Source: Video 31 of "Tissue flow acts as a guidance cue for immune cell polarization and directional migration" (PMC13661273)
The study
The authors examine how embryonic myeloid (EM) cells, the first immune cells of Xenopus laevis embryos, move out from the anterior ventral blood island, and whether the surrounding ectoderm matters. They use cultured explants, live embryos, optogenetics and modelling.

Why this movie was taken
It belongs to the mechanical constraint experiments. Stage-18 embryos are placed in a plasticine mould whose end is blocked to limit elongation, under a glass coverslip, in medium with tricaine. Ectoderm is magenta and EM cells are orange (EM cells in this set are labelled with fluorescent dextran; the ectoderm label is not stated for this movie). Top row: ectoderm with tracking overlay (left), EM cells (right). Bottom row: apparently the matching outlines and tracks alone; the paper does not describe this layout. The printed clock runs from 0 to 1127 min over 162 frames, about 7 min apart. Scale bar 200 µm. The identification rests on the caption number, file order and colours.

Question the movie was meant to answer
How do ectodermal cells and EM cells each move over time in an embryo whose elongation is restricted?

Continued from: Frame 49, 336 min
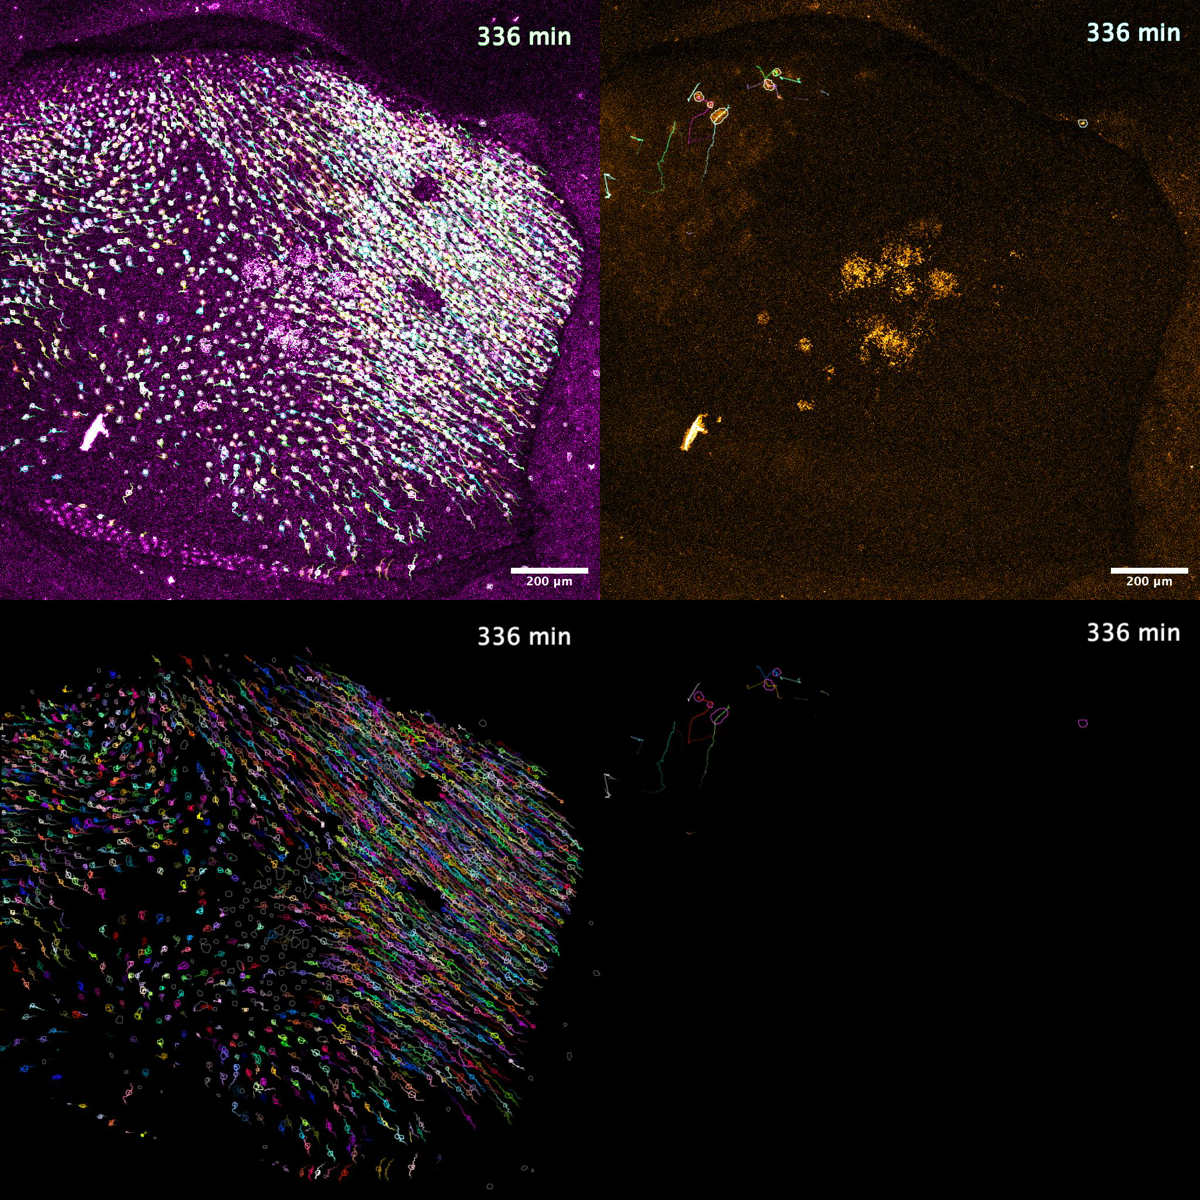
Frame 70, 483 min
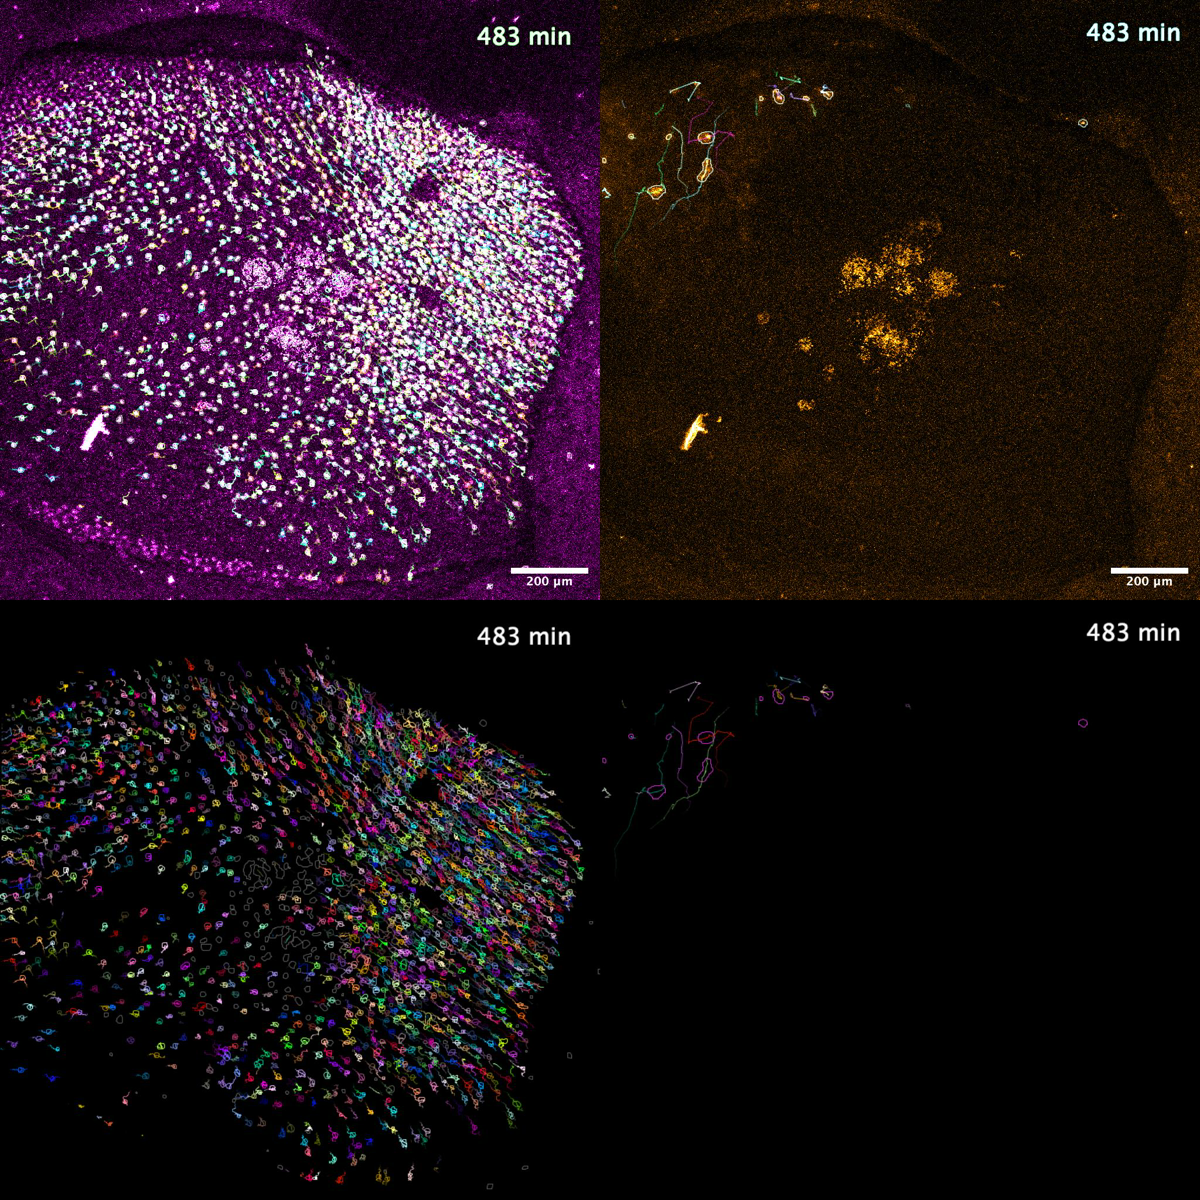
EM-like cells are now migrating individually while the ectoderm loses speed on both sides. Two compact dextran-labelled bodies near the embryo's edge advance steadily inward, about 130-150 µm in 147 min or less, close to 1 µm/min. Neighbouring bodies shift less and change direction. The ectoderm nearest them barely moves now, so it can hardly be carrying them; active migration is the better explanation, although protrusions are too fine to see and the cells' origin is not shown.

On the densely populated flank the ectoderm slows from about 0.4 to 0.2 µm/min. The long parallel paths there shorten steadily while the cells keep their direction and alignment, so the sheet loses speed without losing coordination. Slowing on both sides fits either a weakening drive to elongate or resistance building up as tissue reaches the blocked end. This movie cannot separate the two, and both may contribute.

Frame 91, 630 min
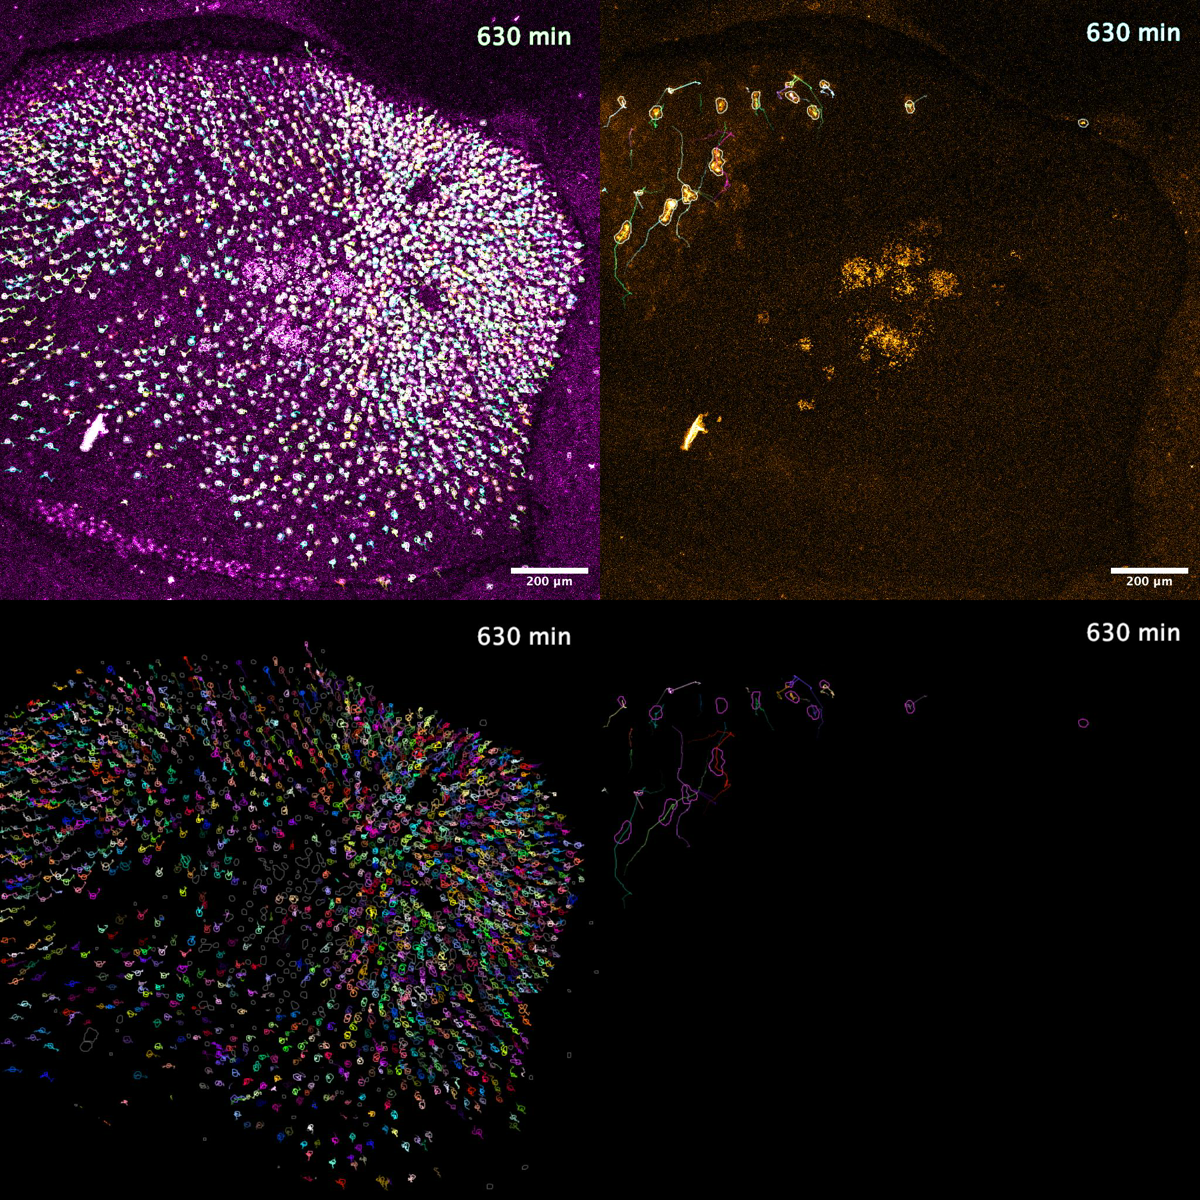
The ectoderm abruptly slips backwards while the EM-like cells beneath it do not follow. Between about 532 and 553 min, cells across the crowded flank reverse by about 10 µm and those nearer the embryo's edge by up to about 20 µm, undoing a little of the earlier flow. The stationary clusters, the rod and the mould-side outline do not shift, so tissue moved, not the stage. A release of stored tension, a muscle contraction despite tricaine, or the embryo settling in its mould could each produce this. Afterwards the streams on the opposite side revive briefly to about 0.2-0.4 µm/min, while the flank resumes only weakly, in a short radial fan.

The compact dextran-labelled cells show no common jump, so they are not rigidly tied to the ectoderm. Their numbers in view rise from about five to fifteen, several travelling inward along similar routes with their own timing. One near the front barely moves until about 560 min, then covers roughly 130 µm in 70-75 min, close to 2 µm/min. Such pause-and-go movement favours active migration over drift, although the revived ectodermal stream nearby may contribute.

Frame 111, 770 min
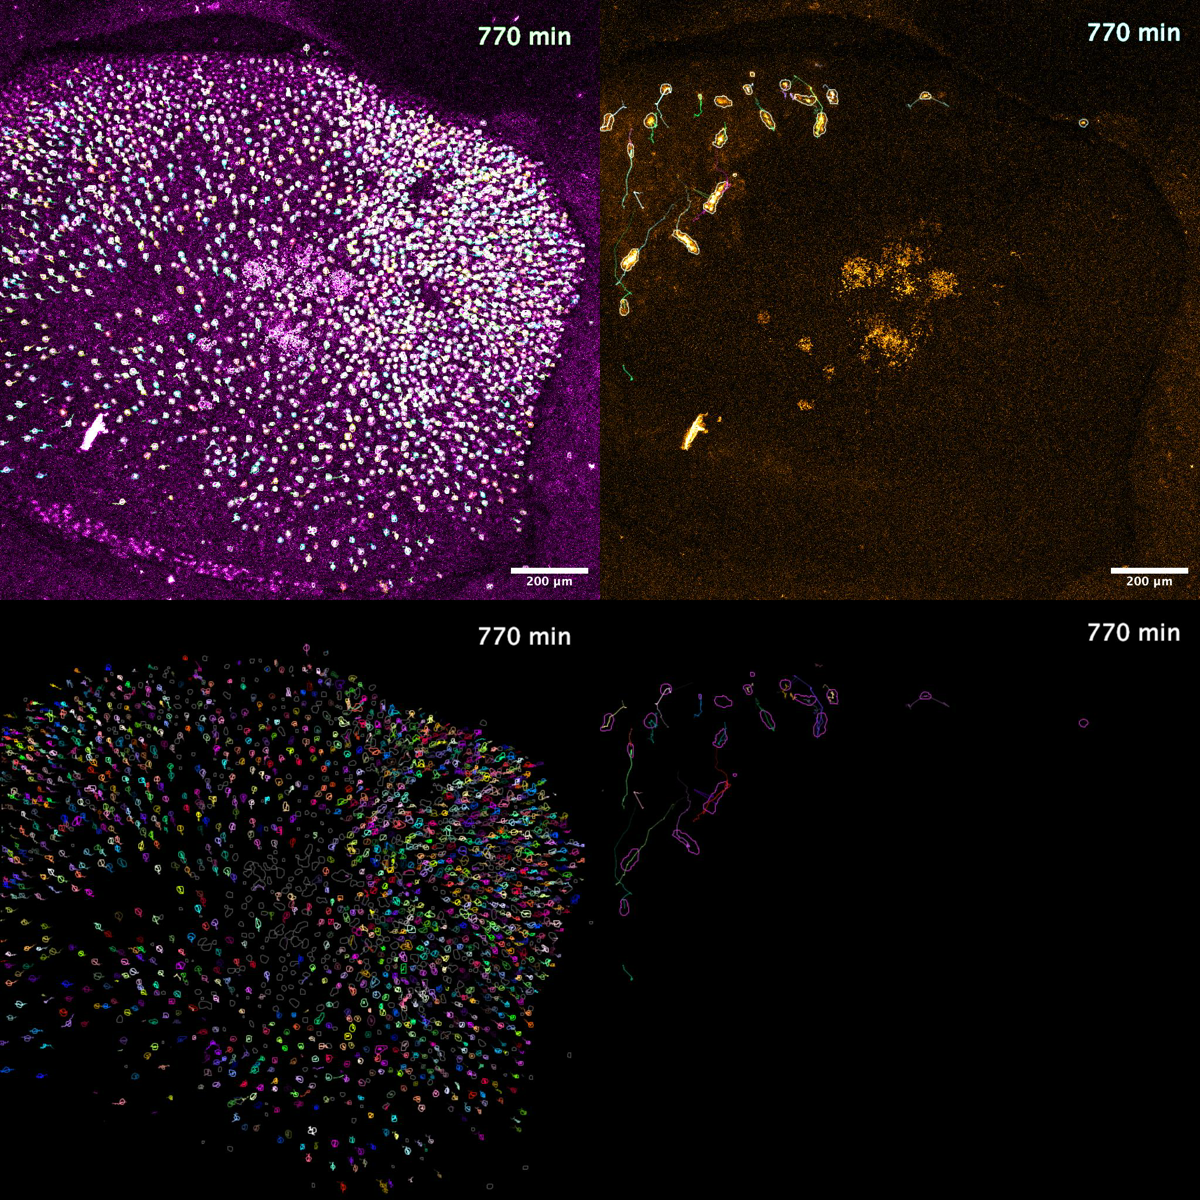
The labelled EM-like cells are now dispersing while the ectoderm beside them slows further, so the two movements are separating. The leading cell advances about 190 µm in 140 min, fastest at first (2-3 µm/min), then slowing to well under 1 µm/min before partly speeding up again. The next cell follows at a steadier rate of about 1 µm/min. Another first bends sideways and then stretches out; at nearly 100 µm long it may be several cells in contact.

More cells come into view singly near the embryo's edge, probably rising into focus, while an isolated one further along barely moves. Uneven timing, turning and shape change fit active crawling, probably by actin-driven protrusion, which is too fine to see here.

Ectodermal paths shorten almost everywhere, and the sheet moves at only about 0.1 µm/min. Cells in its middle even creep back by about 13 µm towards the edge they came from, against the inward travel of the EM-like cells. Current sheet flow is therefore unlikely to carry them. Earlier stretching could still have opened space for them, and the blocked end has evidently not abolished their migration.

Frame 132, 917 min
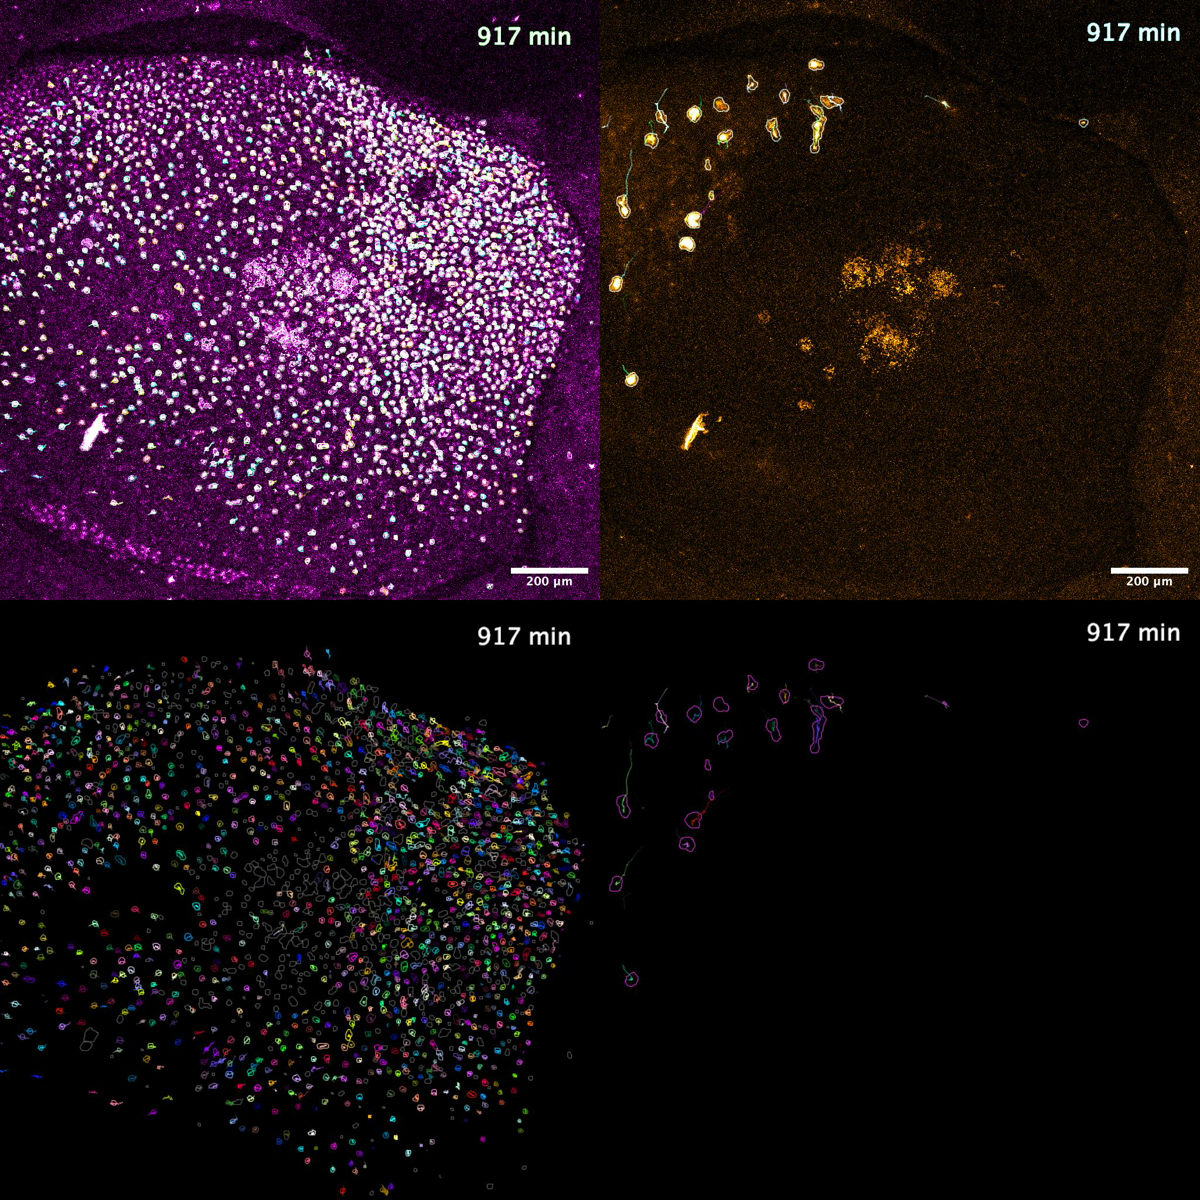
The EM-like cells are now stalling and rounding up at the front of their spread, while the ectoderm around them has almost stopped. One front cell probably advances a further 190 µm at about 2 µm/min, dimming on the way, perhaps by changing depth, then settles by about 870 min as a compact bright body. The cell behind it adds about 65 µm and halts by about 850 min. A third, further back, covers about 150 µm, including a run near 2 µm/min, and comes to rest only around 900 min. Two formerly elongated cells shorten into rounded bodies, and smaller labelled pieces lie behind one of them. These could be detached cells or fragments, so whether such long bodies were single cells or short trains remains open.

Rounding without visible division could reflect lost protrusion or adhesion, but it is not abnormal in itself: in the study's side-by-side movie, labelled cells are mostly compact and round in the unconstrained embryo and more often elongated in the constrained one. Arrival at a stopping site, restraint or declining health could all stop them.

The ectoderm now moves at well under 0.1 µm/min. Since both populations slow, the EM stall may be a delayed response to the ectoderm's, which fits mechanical coupling but equally a shared decline.

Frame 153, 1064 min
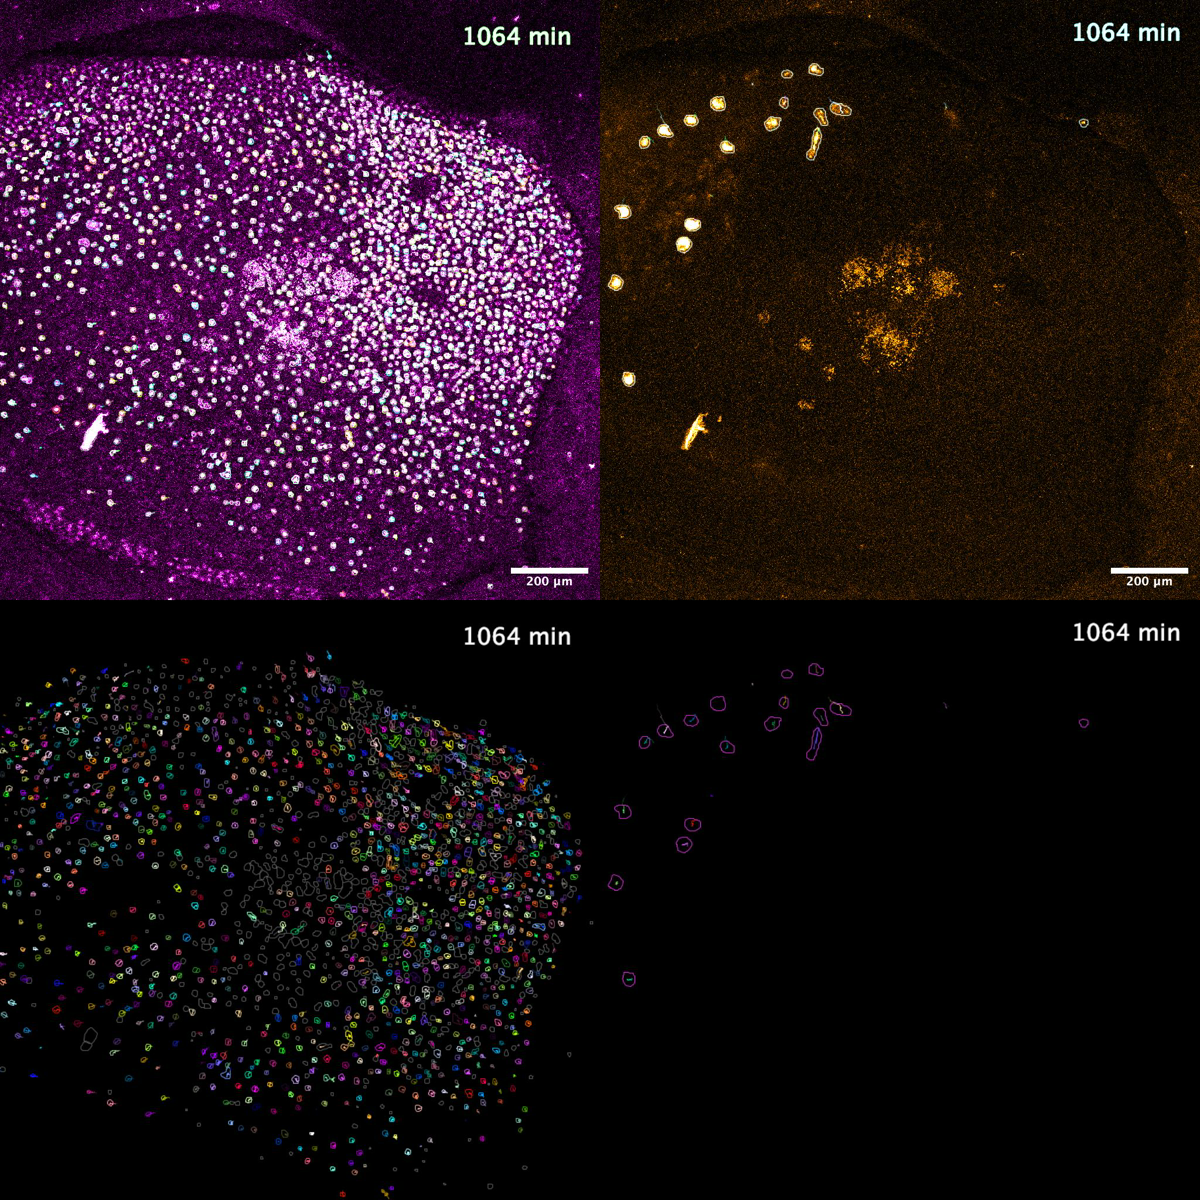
Both populations have now almost stopped. Most labelled EM-like cells shift by no more than about 30 µm in 147 min, and the front ones by much less. The trail behind one halted front cell shortens until it vanishes while the cell stays put, which is the moving time window emptying rather than new movement. Ectodermal cells move by about half a cell width or less, and the uneven spacing across the sheet persists without visible recoil in this interval.

Rounding has spread to most cells behind the front too, so arrival at a stopping site is a less likely general explanation. The cells may have lost protrusion or adhesion, yet a compact shape alone does not show ill health, and one elongated body, about 85-90 µm long, persists. The small pieces trailing one rounded cell disappear, perhaps retracted or lost from detection, weakening the train idea there.

A shared arrest fits tissue jammed by the restraint, but also failing health under prolonged confinement and imaging. In the study's side-by-side movie the labelled cells of another constrained embryo also hardly move late on, so the stall is not peculiar to this embryo. Ectodermal spots stay discrete with no obvious mass shedding, so there is no sign of widespread breakdown.

